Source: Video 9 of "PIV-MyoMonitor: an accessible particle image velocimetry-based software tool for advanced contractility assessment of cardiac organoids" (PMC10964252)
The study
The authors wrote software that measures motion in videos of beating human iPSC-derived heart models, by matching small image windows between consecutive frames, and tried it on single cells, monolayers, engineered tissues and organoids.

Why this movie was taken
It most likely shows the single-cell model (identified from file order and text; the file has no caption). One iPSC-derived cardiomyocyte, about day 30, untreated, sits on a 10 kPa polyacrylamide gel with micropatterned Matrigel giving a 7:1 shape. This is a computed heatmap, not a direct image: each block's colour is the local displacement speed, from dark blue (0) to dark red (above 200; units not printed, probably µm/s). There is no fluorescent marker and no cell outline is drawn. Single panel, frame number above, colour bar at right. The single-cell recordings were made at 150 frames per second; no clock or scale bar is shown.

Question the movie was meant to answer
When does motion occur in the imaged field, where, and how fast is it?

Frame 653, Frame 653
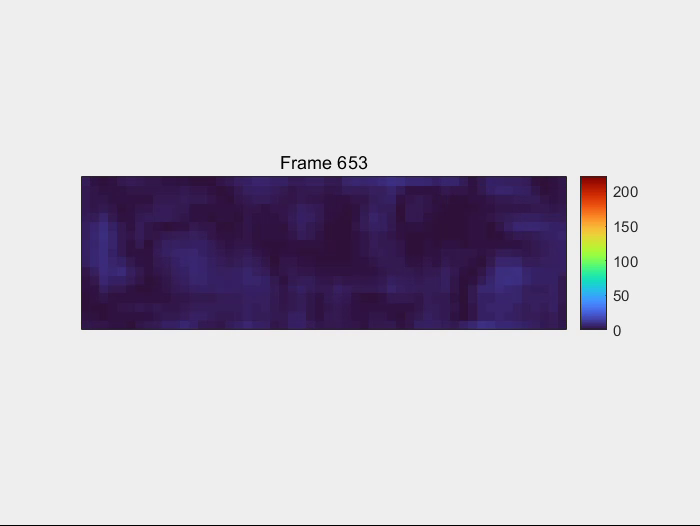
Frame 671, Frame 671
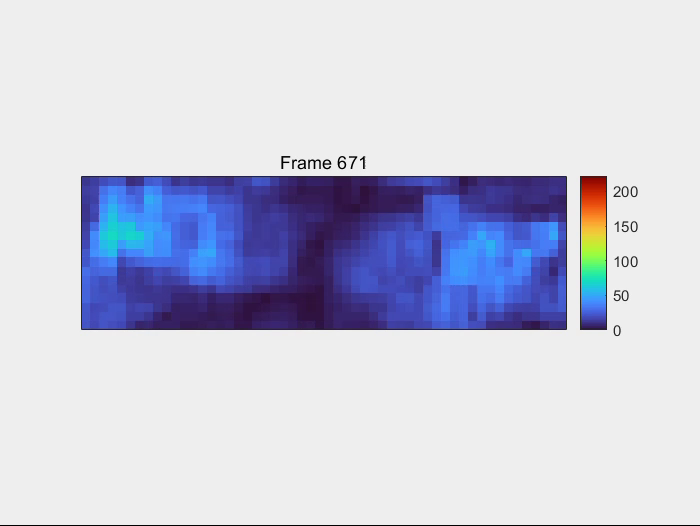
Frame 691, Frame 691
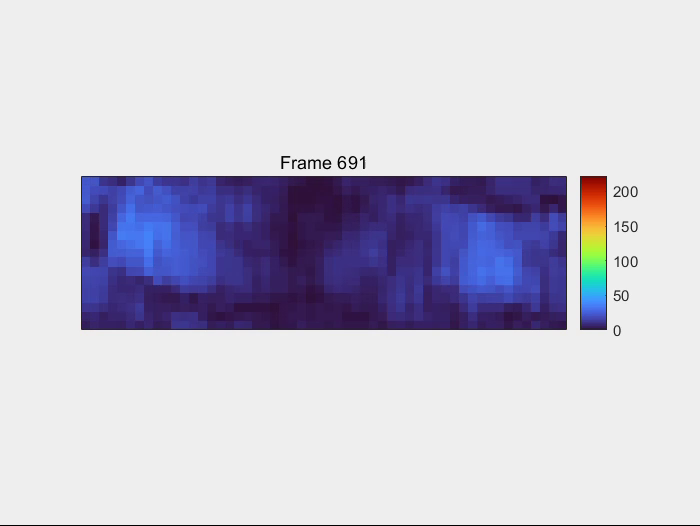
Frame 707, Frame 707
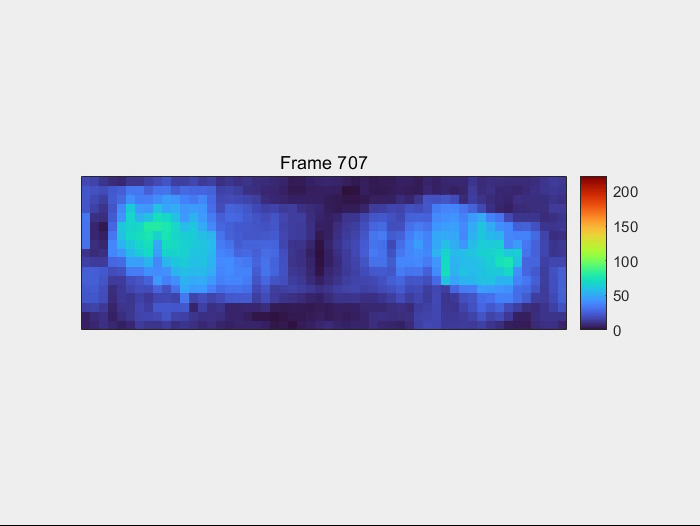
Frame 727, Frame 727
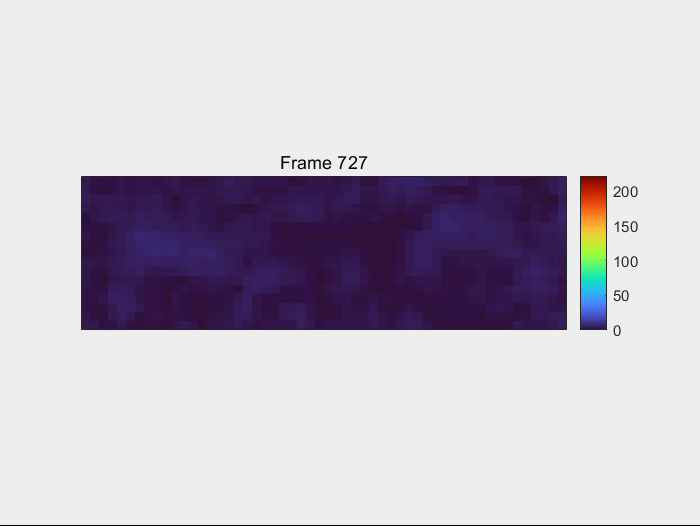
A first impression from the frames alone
The stretching zone moves from the inner cell to the tips during re-lengthening. At frame 707 speed is broad and reaches well into the inner cell. By 713 the inner cell has slowed while the tips have sped up, and each fast region has a steep inner margin farther out. A speed gradient along the cell reports local stretching, so stretching moves outward within a few tens of milliseconds. The two halves do this almost as mirror images. Inference: sarcomeres may yield in sequence, or the tips may hold tension longer because of adhesion or slower local calcium removal. A zone spreading from the centre to both ends of a whole cell is not explained by the background.

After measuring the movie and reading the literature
Heart cell's middle relaxes before its ends
In all five recorded beats of one stem-cell-derived heart cell, the middle regained its length about 25 to 30 thousandths of a second before the outer parts, for reasons this recording cannot settle.

What could not be tested comes first: there is one cell, with no calcium or force signal, so the cause stays open.

A beating heart cell must lengthen again after each contraction. The first reader saw the stretching zone move from the middle of this patterned human cardiomyocyte to its ends. The timing part of that is confirmed in 5 of 5 beats.

In the heatmap, inner speed drops to 0.12-0.17 of outer speed around the relaxation peak in each beat. Speed alone can mislead, because the still point drifts left during relaxation and some inner right-hand blocks keep moving late. So I measured signed motion in the paper's bright-field movie of the same cell. Following ten pieces of the cell, the six outer ones regain half their length 24-31 ms after the four inner ones, and in every beat each outer piece is later than each inner piece. A simulated uniform stretch shows no delay, and window size does not remove it. The piece just right of centre, beside the nucleus, is already lengthening while the left outer piece is still shortening, in 5 of 5 beats, though beyond twice the noise for the outer piece in only 3. The pattern looks like two steps rather than a smooth front, and the tips are slightly earlier than the pieces just inside them.

The two halves disagree about cause. On the right, the middle also contracts 26-36 ms early, which is enough to explain its early relaxation. On the left, inner and outer parts contract together but relax 22-29 ms apart. Sequential yielding under unequal load fits the left half and the larger shortening of the outer zones; activation or calcium timing near the nucleus fits the right half. Segment correlations do not decide between them (rho 0.50, p=0.14 with shortening; 0.61, p=0.06 with contraction time). I put these at about 40% and 35%, and fixed structural weakness at 20%.

The source paper says motion is greatest at the cell edge and plots whole-field traces; Figures 1, 3 and 4 and Supplementary Table 1 do not show the order of stretching. Asynchronous, largely random sarcomere lengthening is known in such cells on patterned gels, and "give" in isolated myofibrils. What remains is a repeatable middle-first order in one cell: a new case of a known kind. It needs more cells, with calcium and traction imaged together.

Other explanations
1. Activation or calcium timing, earliest near the nucleus: about 35%. For: it accounts for the right half fully (contraction lead 26-36 ms, relaxation lead 24-34 ms) and for relaxation starting beside the nucleus; in the lower half of the cell relaxation and contraction times correlate at one window size (rho 0.67, p=0.03). Against: left half, no contraction lead but a 22-29 ms relaxation lead, 5 of 5 beats. Slower calcium decay at the left end would rescue it; untested.
2. Fixed structure, with a weaker or softer centre around the nucleus pulled out by the ends: about 20%. For: fixed order, nucleus in the early zone. Against: the early zone also reaches segment 190-270 px left of the nucleus. Hard to separate from the best account.
3. Matching window, display or folds misread as motion: about 5% together. For: surface folds are visible at peak shortening, and tracked segments end about 2% off their starting length. Against: a second matcher, a four-fold range of windows, both halves of the cell, and a null simulation with no delay. The simulation did not include changing folds.

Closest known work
NEAREST: PMC13574337 (opened): hiPSC cardiomyocytes on micropatterned 5-85 kPa gels; individual sarcomeres lengthen asynchronously with "popping" mostly at the end of contraction, judged largely stochastic, synchrony highest on soft gels. Same: cell type, setting, non-uniform lengthening. Different: passages read give no fixed middle-first order at cell scale.
PMC7932984 (opened): cardiac myofibrils; fast relaxation starts when a few weaker sarcomeres give. Same kind of event; isolated myofibrils.
PMC6597731 (opened): model of lengthening waves between neighbouring sarcomeres, proposed to help diastole; simulation.
PMC10911597 (opened): relaxation and strain rate in trabeculae; tissue scale, and it attributes the effect to strain rate rather than afterload, which is a point against a pure load account.
PMC9299844 (opened): single hiPSC cardiomyocytes show single-peaked contraction; no within-cell timing in passages read.
PMC11208611 (opened), PMC12784218 (opened), PMC12900557 (opened): traction, regional sarcomere software, alpha-actinin tension; no middle-first relaxation in passages read.
PMC12143780 (search result only): extending waves in twitching frog fibres, different tissue and phase.
LEFT AS NEW: a repeatable middle-before-ends relaxation order in one whole patterned cell, with a left half where it is not preceded by a matching contraction order.

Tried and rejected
Rejected: uniform relaxation (null simulation); window size; single-beat accident. Withdrawn after checking: my earlier statement that contraction leads by only 9-14 ms, which came from a grouping that averaged the two halves and left out some segments; with all ten segments it is 11-18 ms overall, about 0 on the left and 26-36 ms on the right. Also narrowed: "middle lengthens while ends still shorten" holds clearly only for the segment right of centre. Not reported: front speed (two-step order, 13.3 ms sampling). Failed: sarcomere tracking (striations weak); second-cell test (none found). Relaxation has a second component of 3.7-4.7% versus 1.4-1.9% in contraction: consistent but small, so most motion still follows one shared pattern.

